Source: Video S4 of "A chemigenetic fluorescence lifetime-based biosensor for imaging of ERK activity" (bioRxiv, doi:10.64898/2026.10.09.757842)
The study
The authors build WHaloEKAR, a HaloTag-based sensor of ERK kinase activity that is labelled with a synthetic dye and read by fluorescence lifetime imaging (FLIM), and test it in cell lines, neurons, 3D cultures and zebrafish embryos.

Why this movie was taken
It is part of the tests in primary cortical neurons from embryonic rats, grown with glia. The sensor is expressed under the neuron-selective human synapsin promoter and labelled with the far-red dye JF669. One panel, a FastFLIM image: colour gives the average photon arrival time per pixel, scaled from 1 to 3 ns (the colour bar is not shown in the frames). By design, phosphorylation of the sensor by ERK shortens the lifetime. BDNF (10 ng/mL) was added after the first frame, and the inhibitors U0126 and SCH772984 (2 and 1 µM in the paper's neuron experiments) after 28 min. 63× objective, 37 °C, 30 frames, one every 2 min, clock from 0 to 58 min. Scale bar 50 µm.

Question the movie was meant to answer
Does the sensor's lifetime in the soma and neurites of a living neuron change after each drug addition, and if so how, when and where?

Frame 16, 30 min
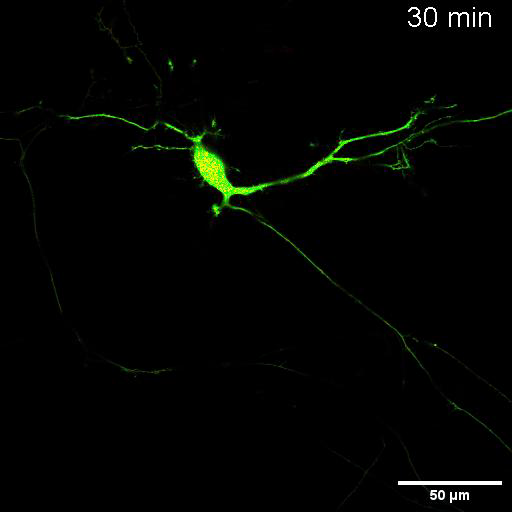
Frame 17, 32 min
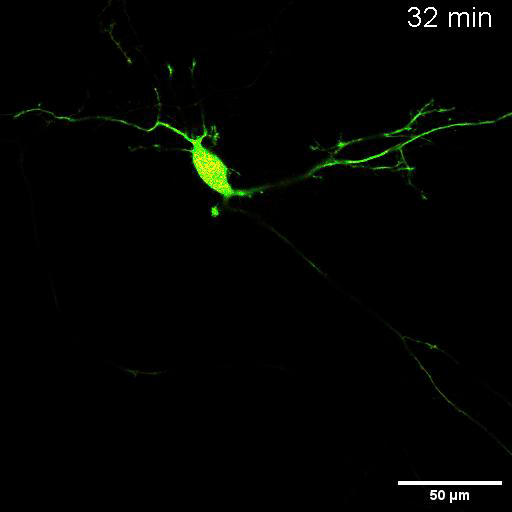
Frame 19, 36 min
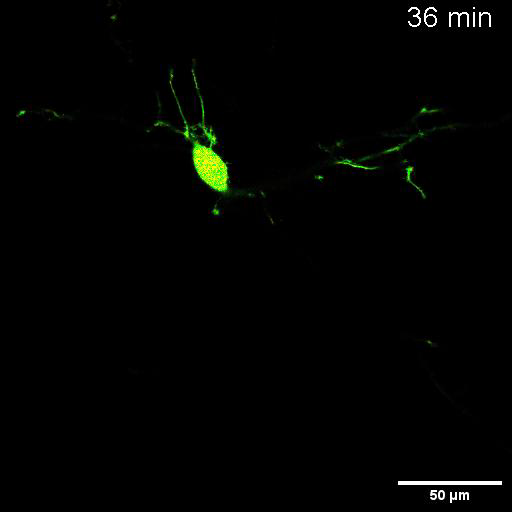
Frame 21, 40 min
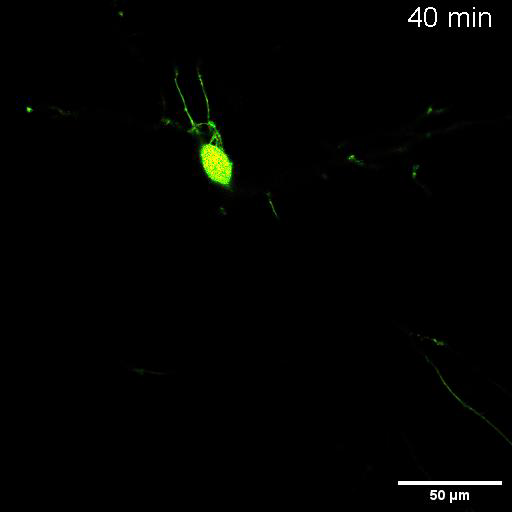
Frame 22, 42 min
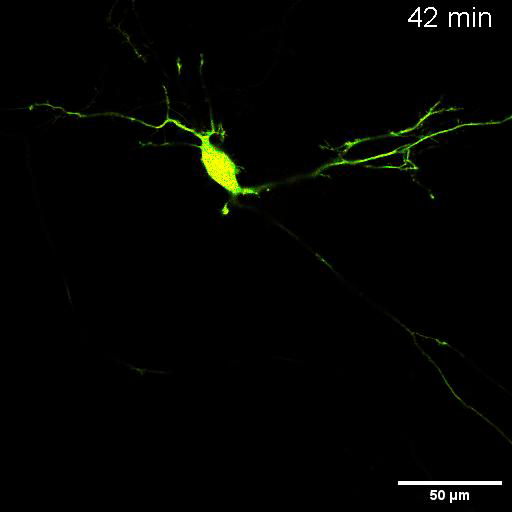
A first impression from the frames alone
The second upright process may grow or move into place around 26-30 min, rather than only coming into focus. Seen: the first upright's tip shows from 0 min, but the second tip is absent in the earlier frames. It first shows around 26-28 min and is still present at 30 min. The 30 min frame is among the deepest-looking in the movie, with the presumed axon's base and dendrite trunk at their sharpest, and comparably deep frames at 0 and 16-22 min lack the tip. Focus moving upward explains the shafts appearing at 34 min but does not easily explain a new tip in a deep plane. Inference: the process may have extended, thickened or leaned over during sustained ERK activity and before inhibitor action. Established: BDNF-TrkB signalling can promote filopodia and neurite outgrowth in other neurons. The notes credited these tips to refocusing.

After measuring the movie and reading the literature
Second upright process was there from the start
In the one neuron filmed, the thin process said to appear 26-30 minutes after BDNF is already visible, dim, at the same place in the first frame; later it mostly comes into focus, with a small change at its tip whose cause cannot be told.

What cannot be tested comes first: there is one neuron, one process and one focal plane, only one frame before BDNF, and no untreated control. No statement about cause can be made.

The first reader saw a second thin process above the cell body appear at 26-30 min after BDNF and suggested growth. The claimed absence before then is wrong. The tip is visible in the first frame, before BDNF, at the same place beside the first tip. Its peak is above five same-size boxes in 29 of 30 frames, 16 of the first 17. The exception is 20 min, where a faint V is still seen by eye. Its distance from the first tip is 23-26 px through 32 min and 20-24 px afterwards. Two of the frames read as lacking it, 16 and 18 min, have a brighter peak (41, 46) than 26 min (37).

What changes is brightness and tip shape. The summed signal rises when low-lying axons dim, as moving focus predicts; this holds for frame-to-frame changes in frames 1-17 (Spearman -0.73 and -0.76), so it is not only a shared time trend. At 34-40 min both shafts sharpen together. I infer that focus is the main cause.

Several measurements go against focus alone. The peak does not follow the axons (-0.14, -0.17). At 30 min the axons are sharp, yet the peak of 85 is about 3.5 times, and the sum 1.5 times, what frames 1-13 extrapolate to, by a weak fit. The tip is weak relative to the first tip at 20-24 min (0.13-0.24 against 0.34 at the start and 0.36 at 30 min). In frames 22-30 the relation to focus has the other sign, not significantly. So part of the reader's argument stands: something local happened at the tip. Two arms are resolved in 7 of the first 17 frames, last at 26 min, and one compact peak at 28-32 min; but single peaks are also common earlier. Compaction, a change of height, and tilt when the inhibitors went in (an 8 px jump) all remain open. BDNF or ERK as cause is untested.

The source paper reports lifetimes, not shape, in the passages and figures read (Fig. 4; Methods; video legends), and its other movies are of cell lines. The nearest paper opened shows BDNF-induced, MAPK-dependent axonal filopodia in hippocampal neurons (PMC2696597); another shows spontaneous tip motility in rat cortical neurons (PMC8363002). Nothing is left here as new.

Verdict: the late appearance is a visibility effect of a process already there; the small tip change is seen, its cause is not known.

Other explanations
1. A new process grew out at 26-30 min: about 1%. Against: tip in frame 1 at the same place.
2. An existing tip compacted, thickened or changed height at 24-30 min, added to focus: about 60%, not exclusive with the main reading. For: two arms at 24 and 26 min become one peak at 28-32 min, and the peak exceeds the focus fit. Against: one arm alone is also resolved in frames 1-3, 8, 9, 11 and 12; the 30 min sum (2315) is below that of 6 min (2946).
3. That change is caused by BDNF or ERK: about 5%. For: it falls within BDNF, and all resolved two-arm frames come after BDNF. Against: no untreated neuron, n = 1; only one frame precedes BDNF, so a baseline of tip motion does not exist. The movie neither shows nor excludes it.
4. Tilt or stage disturbance at inhibitor addition: about 25% as a contributor. For: soma jumps about 8 px in rows between 28 and 30 min. Against: the peak was already 70 at 28 min.
5. Compression created the early tip: about 1%. Against: empty boxes; for: frame 11 does not pass.

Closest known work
Nearest opened: PMC2696597 (passages). BDNF (100 ng/mL, 20 min) raises axonal filopodia in fixed 3 DIV hippocampal neurons and PD98059 blocks it. Same: BDNF, MAPK, tens of minutes. Differs: new axonal filopodia, population counts, controls; here one upright process present before BDNF.
PMC8363002 (opened, passages): rat neocortical neurons at 5-9 DIV, 4 h time-lapse; terminal dendrites extend, retract, branch and prune in wild type too. Same: cell type, tip motility. Differs: no BDNF, no ERK sensor.
PMC1995039 (listing only, not opened): leptin raises dendritic filopodia motility.
Left as new: nothing that this movie can establish.

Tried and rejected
Growth from nothing: rejected. Compression artefact: rejected by empty boxes except in frame 11, which does not pass. Focus regression: too weak in frames 1-13 to predict 30 min. Trunk level as a focus index: uninformative in levels (-0.15), -0.56 in changes. Peak against focus in frame-to-frame changes: no relation. Early lifetime of the second tip: not measured, colour mostly lost in dim blocks. Process length: not measurable with the shaft out of plane. My first draft said the arms move before the lifetime change as evidence against BDNF; dropped, because all resolved two-arm frames follow BDNF.

